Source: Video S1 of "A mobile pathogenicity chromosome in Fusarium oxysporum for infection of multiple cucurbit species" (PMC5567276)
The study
The authors sequence the genome of F. oxysporum f.sp. radicis-cucumerinum (Forc), a fungus that causes root and stem rot in cucumber, melon and other cucurbits, and use gene deletion, chromosome transfer and chromosome loss to test which parts of the genome matter for disease.

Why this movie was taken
It is cited in the introduction, where the infection by Forc is compared with that of related strains that cause wilt. A single panel shows a piece of plant tissue, presumably an inoculated cucurbit root, in greyscale transmitted light with green fluorescence overlaid. Green is presumably GFP made by the fungus; the paper does not state the strain, reporter, host species or time after inoculation for this movie. The greyscale image looks the same in the first and last frames while the green differs, so the frames may be successive focal planes rather than time points; this is unsure. No clock is printed. Scale bar 400 µm.

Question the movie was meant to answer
Where is the fungus in the plant tissue, and how is it distributed?

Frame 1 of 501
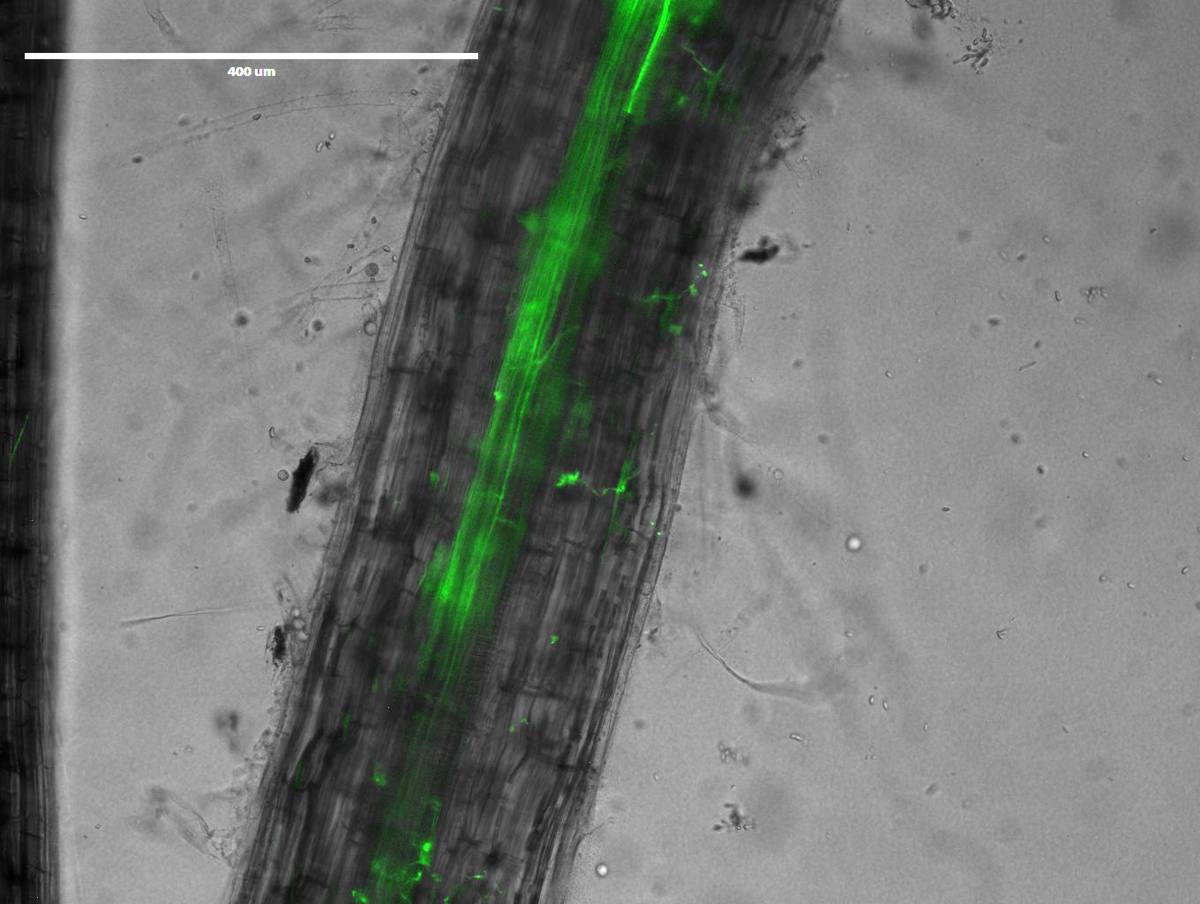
The tissue appears to be a young cucurbit root: an epidermis with root hairs, a cortex of elongated cells in files, and a central stele whose xylem carries water to the shoot. Fine cross-banding beside the central strand probably marks the thickened walls of xylem vessels.

From other work, *Fusarium oxysporum* hyphae attach to the root surface, enter and cross the cortex, often between cells. Wilt-causing strains then travel up the vessels, whereas root-and-stem-rot strains such as Forc also destroy cortical tissue. The movie asks how the fungus is divided between these compartments.

Here the presumed GFP-expressing fungus is already well established. Most signal runs along the stele as parallel strands, as expected of hyphae following vessels, with a few thin side branches angling off. The cortex holds only scattered, crooked hyphae, some near the epidermis, which could be entry routes or outgrowths from the stele; one frame cannot give the direction. Cortical cell files still look largely intact, so extensive rotting is not evident here.

Lignified xylem can autofluoresce, so the diffuse central glow may be partly plant wall or out-of-focus hyphae; the discrete, branching threads are the firmer evidence for fungus.

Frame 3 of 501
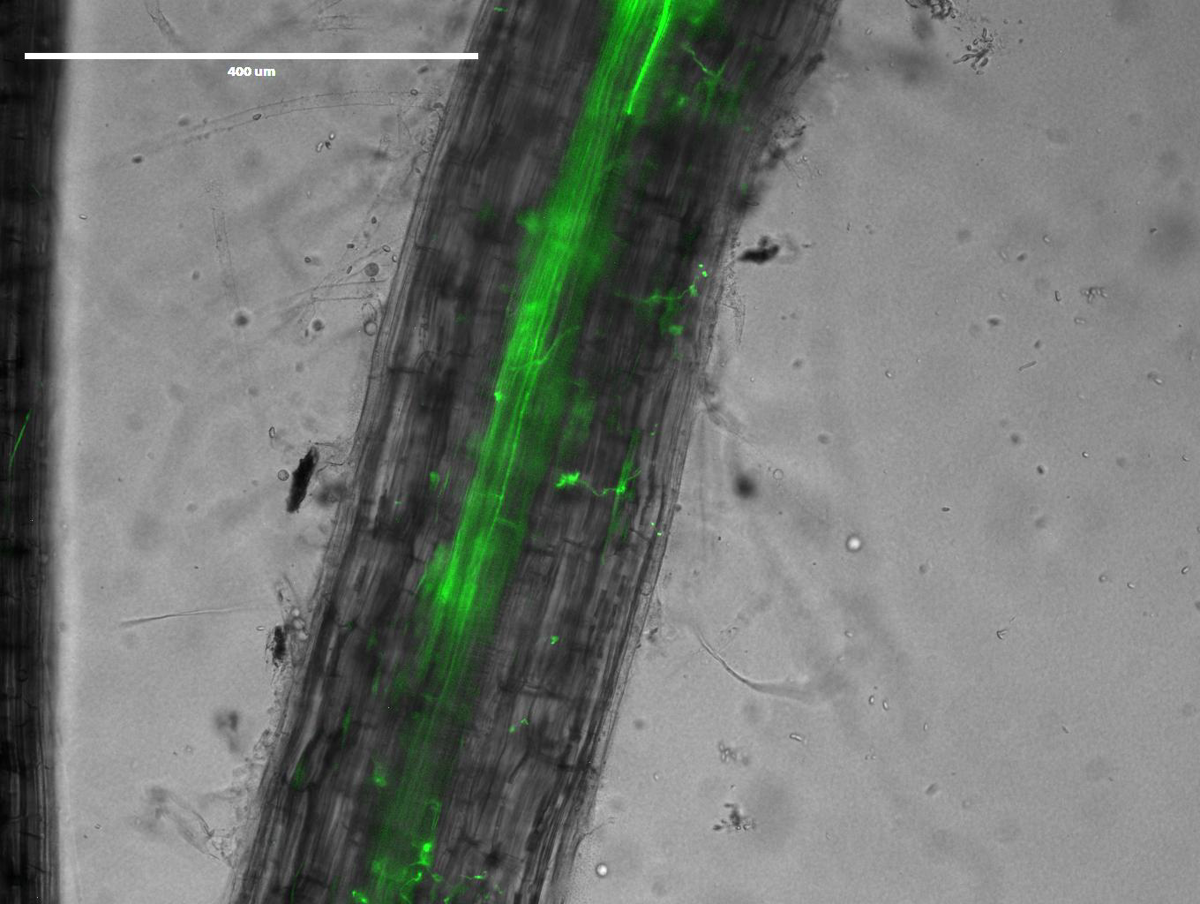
The fungus keeps the same distribution, with most signal along the stele and a few separate hyphae in the cortex. No hyphal tip can be followed advancing, and the end of the brightest stele thread stays where it was.

The small differences are in faint signal. The lower stele glows slightly more, and in the outer cortex a thread lying parallel to the cell files becomes a little more continuous where it meets the crooked hypha. That thread probably follows the long walls between cortical cells, while the crooked hypha crosses the files, so the fungus may be using both lengthwise and crosswise paths here.

*Fusarium* hyphae extend at their tips, so growth should add length at particular ends. Instead the whole colony brightens by about a quarter while the bright threads stay fixed. This fits stronger recorded signal at the start of the movie better than new hyphae or a change in depth, though very slow growth is not excluded over so few frames.

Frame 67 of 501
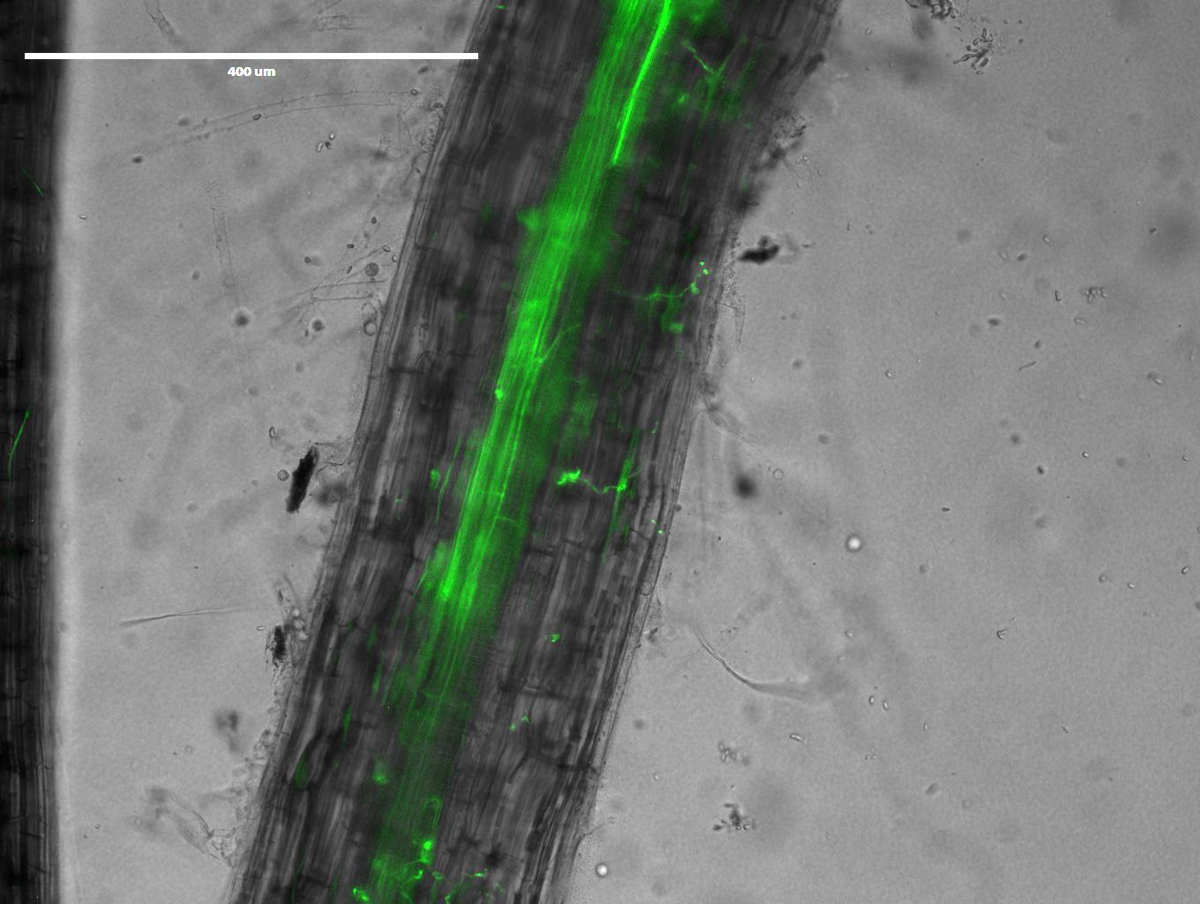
A hypha is now growing lengthwise inside the stele. The brightest thread keeps its older part in place and lengthens at one sharp end, adding roughly 45 µm over these 64 frames, with more gained in the second half than the first. This is what tip growth should look like: in filamentous fungi, vesicles carry wall material to the apex while turgor drives it forward. Strong presumed GFP right up to the end suggests a cytoplasm-filled, active tip.

Its straight, unbranched path along the strand suggests that it follows a xylem vessel, where an open lumen offers little resistance, but it could also run between stele cells. A thin thread beside the stele also becomes clearer, possibly a second hypha, while the main cortical hyphae barely change.

Steady one-ended elongation while the cortical hyphae stay equally sharp favours a time-lapse, though focusing along a slanting hypha could mimic it. Whether the tip heads toward shoot or root apex is unknown.

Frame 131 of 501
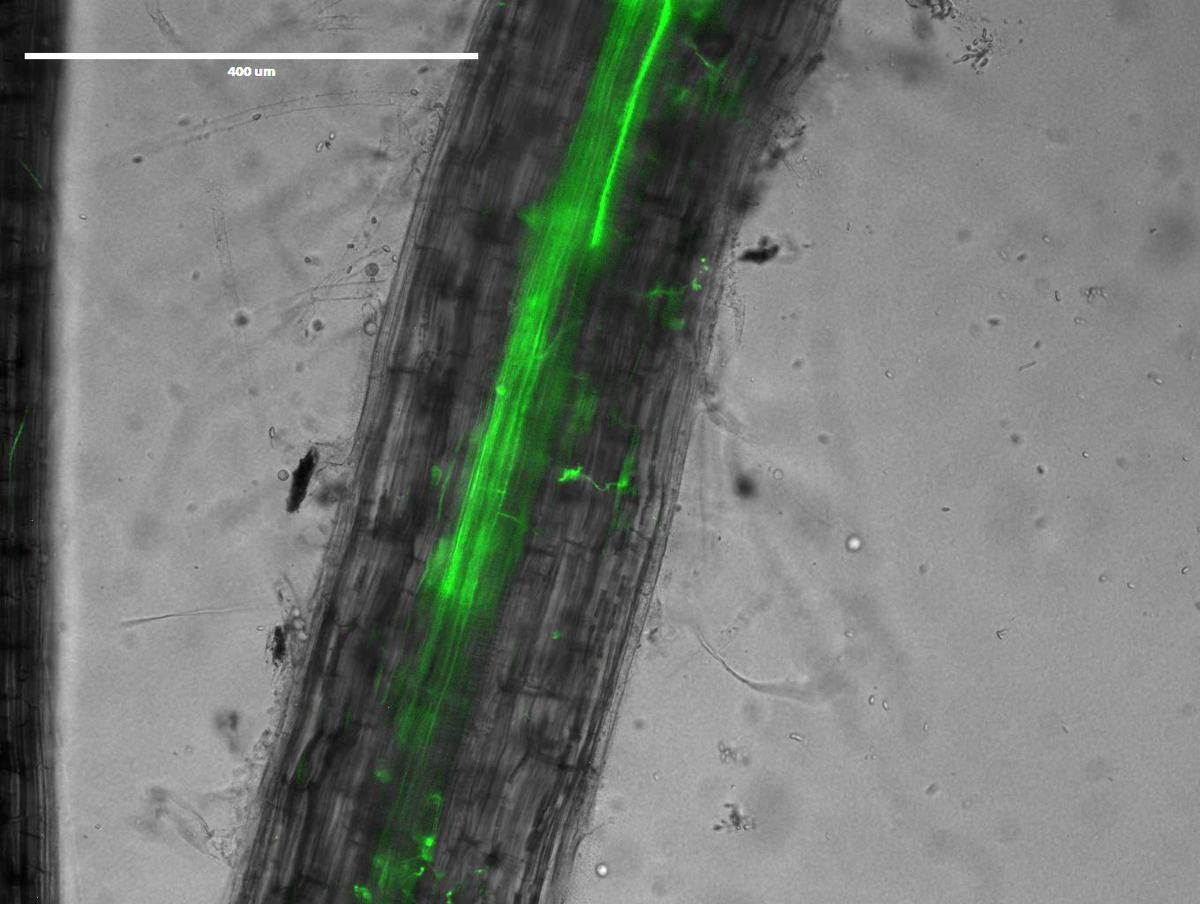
The fungus along the flank of the stele keeps extending, and faster than before. Its tip moves about 75 µm in these 64 frames, compared with roughly 45 µm in the previous 64. The advance is nearly even throughout, with no pause or branch, so cell walls across its path are not visibly stopping it. The new segment stays parallel to the stele, which still fits growth inside a vessel or along a gap between stele cells. Sustained extension needs wall material and membrane delivered to the apex, probably supplied by cytoplasm from the older hypha behind it.

On the opposite flank, another stele file brightens progressively, and the edge of that signal creeps toward the other end of the root. It is fainter than the first front, but hyphae may be growing both ways along the vessels.

The older part of the first strand stays sharp and in place while only the end advances, which further favours tip growth in a time-lapse over a focal series. The oblique thread leaving the stele and the inner part of a cortical hypha fade; cytoplasm may be withdrawing from these segments, but bleaching or slight defocus could look the same.

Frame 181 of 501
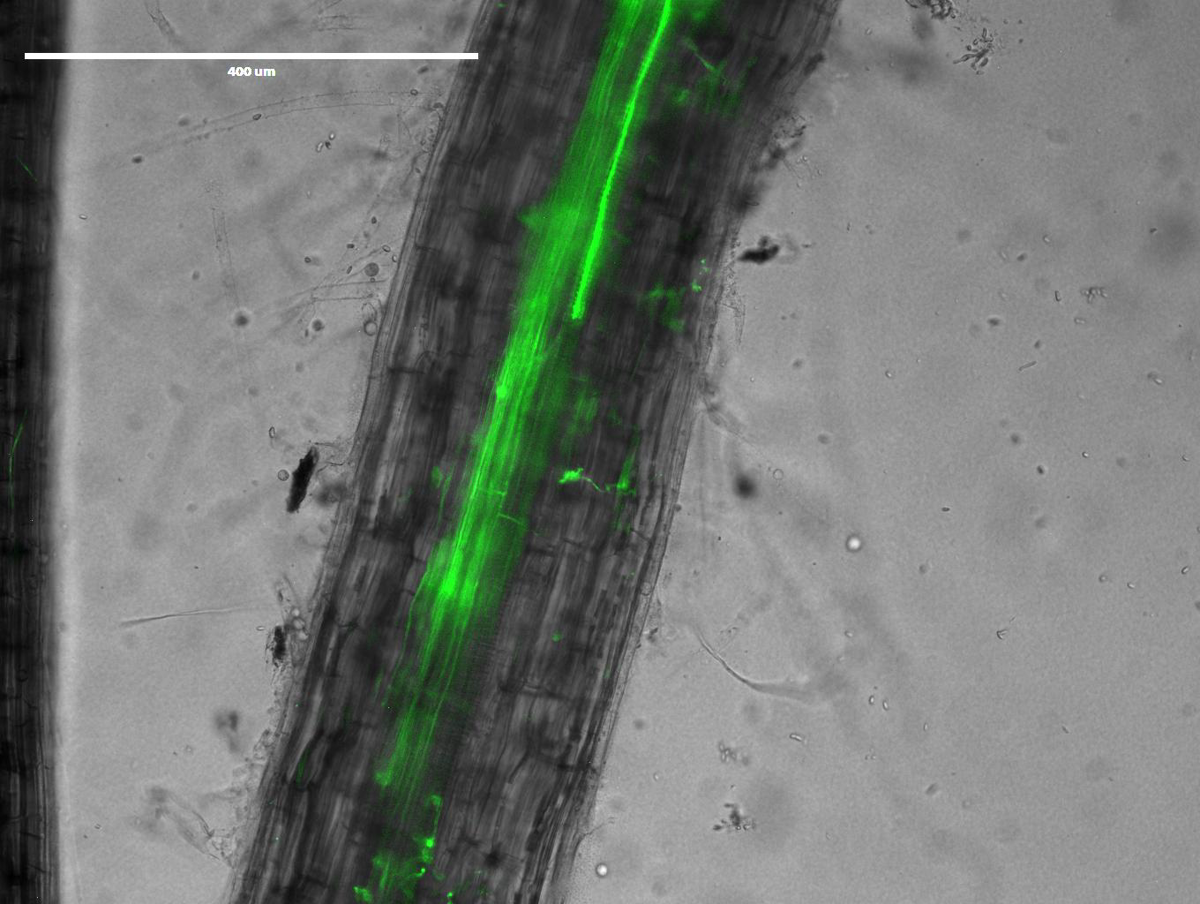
The fungus is extending along several stele files, and in both directions. The strand on the stele's flank adds about 65 µm in 50 frames at a nearly even pace, slightly faster than before, so its apex still has enough turgor and wall material and no cell end wall has stopped it. Farther along the stele, fine parallel threads lengthen the same way, while on the opposite flank the edge of a brightening file moves some 30–40 µm toward the other root end. The cortical hyphae hold their shape meanwhile. A slow move through depth should not push edges in opposite directions while leaving the cortex equally sharp, so growth is the better reading.

The main strand's blunt end and finely serrated margins suggest a close relation to the xylem. At roughly 7 µm, including glare, it looks wider than a typical *Fusarium* hypha (a few µm). It may be several hyphae packed into a narrow vessel, or one pressed against ring or spiral wall thickenings, so my "single hypha" reading is less secure.

The greyscale is one still image reused throughout, so it cannot show whether the cortex remains intact.

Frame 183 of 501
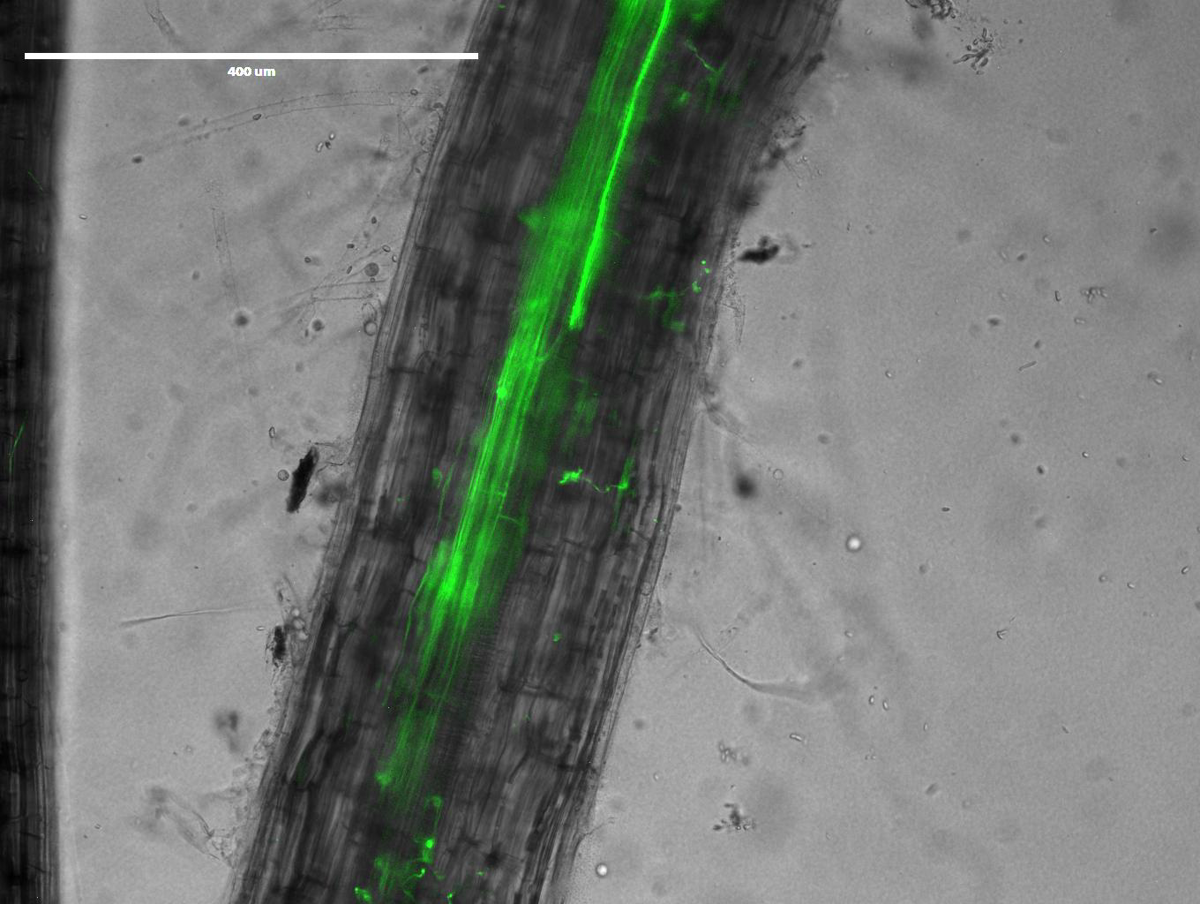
The colony's distribution hardly changes, and the change in this step lies mostly in the recording. Recorded signal drops by about a fifth in a single frame, then partly returns in the next. The faint threads in the lower cortex lose most, glow in the stele thins, and a fine thread in the upper cortex looks crisper, so a small refocus probably accompanied the drop. Separate hyphae have no reason to change together like this.

The fungal front on the stele's flank moves 6–7 µm in that frame, against a usual 1–2 µm, then almost nothing in the next. The recording may have paused briefly while the front kept growing, or the sharper view may show its end better. The edge on the opposite flank does not clearly jump, so this step does not decide between them. It does not undo the steady growth seen before.

With less glare, a thin oblique thread shows more clearly, running from near the strand's end to the main bundle of the stele. It is probably a hypha crossing between neighbouring files. In vascular wilt, conidia lodged at pits can germinate and penetrate a neighbouring vessel, spreading the colony across the xylem [PMC4632733], though no pit is resolved here.

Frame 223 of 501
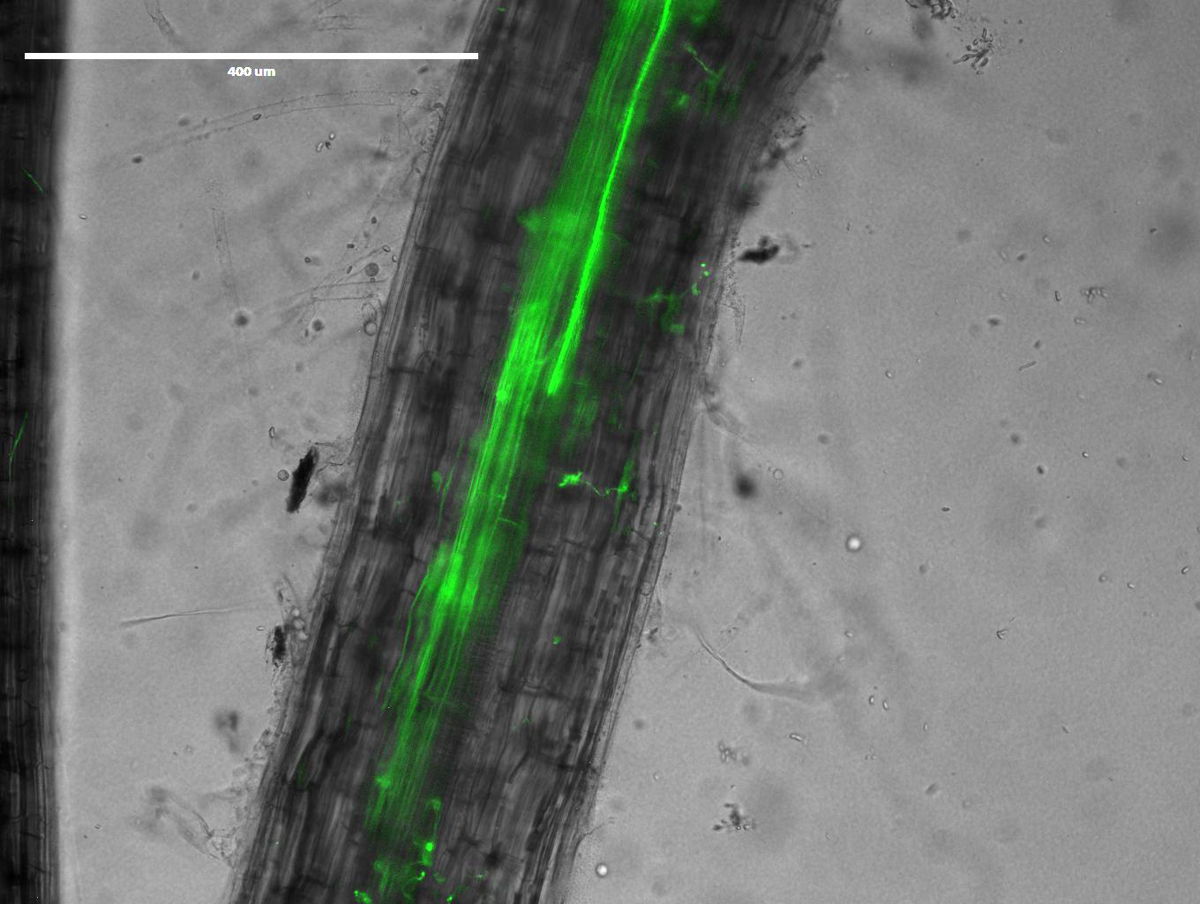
The fungus advances through the stele along at least three files, in both directions. The strand on the stele's flank reaches about 63 µm farther, faster than before at roughly 1.6 µm per frame, keeping its blunt end and serrated edges. A second strand farther down the stele lengthens about 55 µm the same way, and the edge on the opposite flank moves roughly 30 µm toward the other root end. Cortical hyphae keep their shape through all of this. One slow move through depth would not easily drive fronts both ways, so hyphal growth along vessels is the better explanation.

The first strand passes the oblique thread without turning or visibly branching, so that thread probably joins or crosses the column partway along rather than marking its end. Fine threads in the separate tissue piece become a little clearer, mostly as recorded signal recovers from its drop.

Several stele files are now occupied over a long stretch, while the cortex still shows the same scattered, crooked hyphae. Vessels probably offer the colony an open lengthwise route, with little evidence of dense cortical colonisation here.

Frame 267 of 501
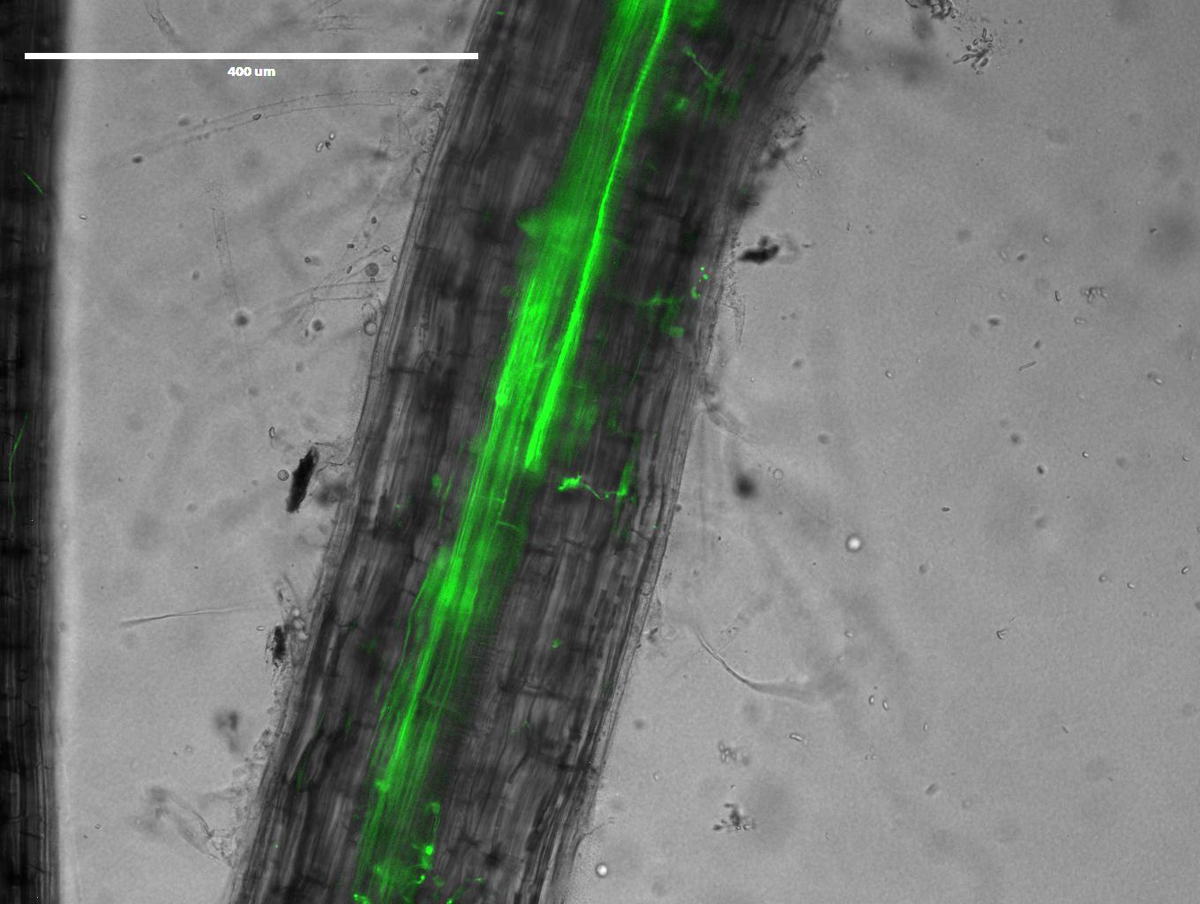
The fungal column in the xylem grows on, unbroken, for another 65 µm or so along the same stele file, at about 1.5 µm per frame. It keeps its width and blunt end, and neither branches nor narrows, as expected if the colony fills one continuous vessel.

The second strand, farther down the stele on its opposite flank, becomes continuous over about 75 µm more in the same direction. Higher on that flank, another front moves some 30 µm toward the other end of the root. Fronts moving both ways at their own speeds are hard to obtain from tilted tissue passing through focus, but are expected of hyphae spreading from occupied stretches of several vessels.

A fine thread in the separate tissue piece also gains length at one end while the rest stays put; that could be growth or a slight drift in depth. Beside the second strand, fine parallel lines joined by a crosswise line could be hyphae crossing between files or simply autofluorescent vessel walls. The crooked cortical hypha barely changes, so most added length here lies in the stele.

